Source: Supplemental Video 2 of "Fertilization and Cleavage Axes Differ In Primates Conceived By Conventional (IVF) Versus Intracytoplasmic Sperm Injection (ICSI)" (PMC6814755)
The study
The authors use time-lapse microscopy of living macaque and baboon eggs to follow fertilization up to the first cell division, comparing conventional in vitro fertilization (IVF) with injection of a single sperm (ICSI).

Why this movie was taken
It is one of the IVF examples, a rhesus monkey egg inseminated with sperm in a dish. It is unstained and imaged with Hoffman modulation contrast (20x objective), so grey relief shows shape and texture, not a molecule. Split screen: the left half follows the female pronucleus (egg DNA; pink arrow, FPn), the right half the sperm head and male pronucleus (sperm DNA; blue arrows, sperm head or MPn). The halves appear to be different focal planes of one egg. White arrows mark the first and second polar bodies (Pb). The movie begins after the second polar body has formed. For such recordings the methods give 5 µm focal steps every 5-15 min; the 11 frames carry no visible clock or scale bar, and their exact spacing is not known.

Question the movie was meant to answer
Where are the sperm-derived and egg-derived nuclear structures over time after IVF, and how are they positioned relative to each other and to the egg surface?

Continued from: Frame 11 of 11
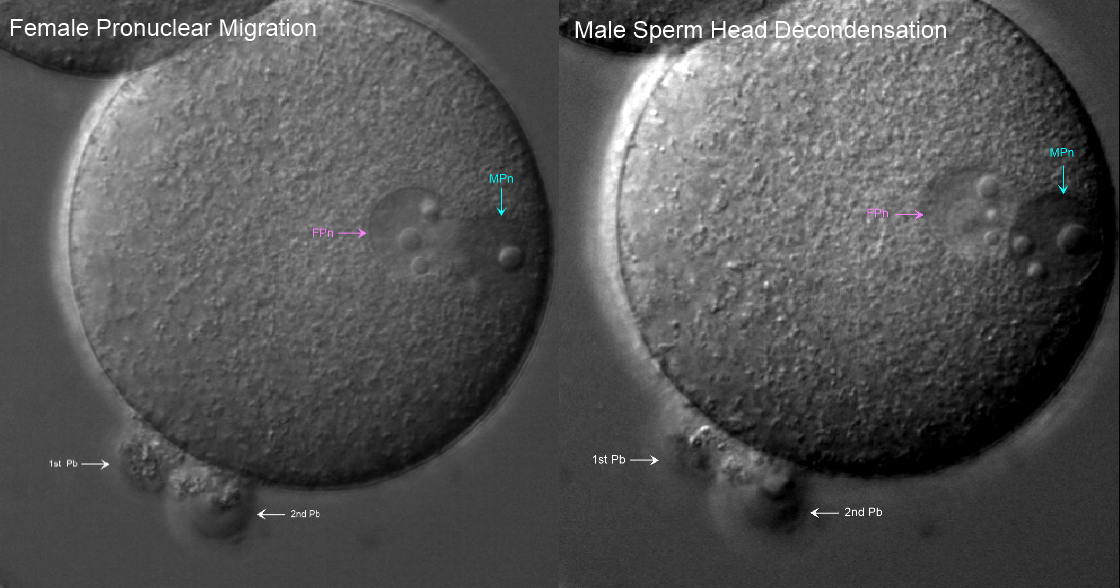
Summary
After meiosis, this fertilized egg must rebuild two nuclei from widely separated chromosomes and bring them together before division. Neither genome had a complete visible envelope in frames 1-2, although a smooth patch marked probable sperm decondensation in frame 2. Both were marked as pronuclei in frame 3, and the male's envelope was traceable by frame 4. The female pronucleus moved inward from the polar-body pole between frames 3 and 4, then crossed roughly a quarter of the egg's diameter to lie beside the male by frame 5.

The male made no comparable journey. His apparent position slid outward and along the surface, mainly in frames 3-8, partly perhaps because the egg rolled. From frame 6 the pair lay roughly along an egg radius, male outermost under the cortex, and by frames 9-11 their envelopes nearly met. The line joining them kept turning one way, by about 85 degrees in projection from frame 5 to 11. The male pronucleus appeared to grow from about a seventh of the egg's diameter in frame 4 to nearly a fifth by frame 7. Both remained separate.

In primates, a microtubule aster grown from the sperm centriole, with dynein, is thought to move the female; neither is visible. Without a clock, only frame order is certain.

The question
The movie answers this partly. Frames 3-5 clearly show the egg-derived pronucleus travelling from the polar-body side to its partner, closing the projected gap from about 0.47 to 0.13 egg diameters between centres, and frames 5-11 show the two remaining neighbours. The male lies on the cortical side and the female about halfway between centre and surface; no centring occurs. Their arrangement is approximately radial from frame 6, closest to it in frames 8-9. Frames 9 and 11 best support close apposition.

Less secure are the sperm head's position in frame 1, which rests on the arrow, and the male's outward shift by frame 6. Focal changes and egg rolling prevent true three-dimensional distances, so membrane contact is unproven. Absolute timing and speed are unavailable, and one egg cannot establish what is typical.

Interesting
1. The pair meets and stays beneath the cortex, male outermost (frames 6-11). In mouse zygotes both pronuclei are instead carried toward the centre (PMC7864974). Cortical anchoring could outweigh centring forces here. Another rhesus egg in this study, fertilized by ICSI, kept its pair off-centre until breakdown and began cleaving on that side, which makes late centring less likely. I am fairly sure of the position, unsure of the cause. Longer three-dimensional imaging with labelled microtubules and actin, plus dynein or actin inhibition, would test this.

2. The nucleolar precursor bodies repeatedly rearrange, and several remain in each pronucleus at the end, whereas in mouse zygotes they typically fuse into one large body (PMC6101414). The largest male body is cortical in frame 11 while two others lie on the female's side. This could reflect nuclear rotation, fusion or incomplete polarization. The changing layout is clear, but tracking individual bodies is uncertain. Frequent focal stacks with labelled chromatin and nucleoli would separate these possibilities.

3. The polar bodies shift and change appearance, and an elongated lobe accompanies the second in frame 6. No zona pellucida is visible, although a thick one is obvious in the study's ICSI recordings, so this egg is probably zona-free, leaving it free to roll and its polar bodies loosely tethered. Deformation or fragmentation of a polar body is plausible; my confidence there is low to moderate. Membrane and DNA labels, with zona-intact eggs for comparison, would test this and measure rolling.

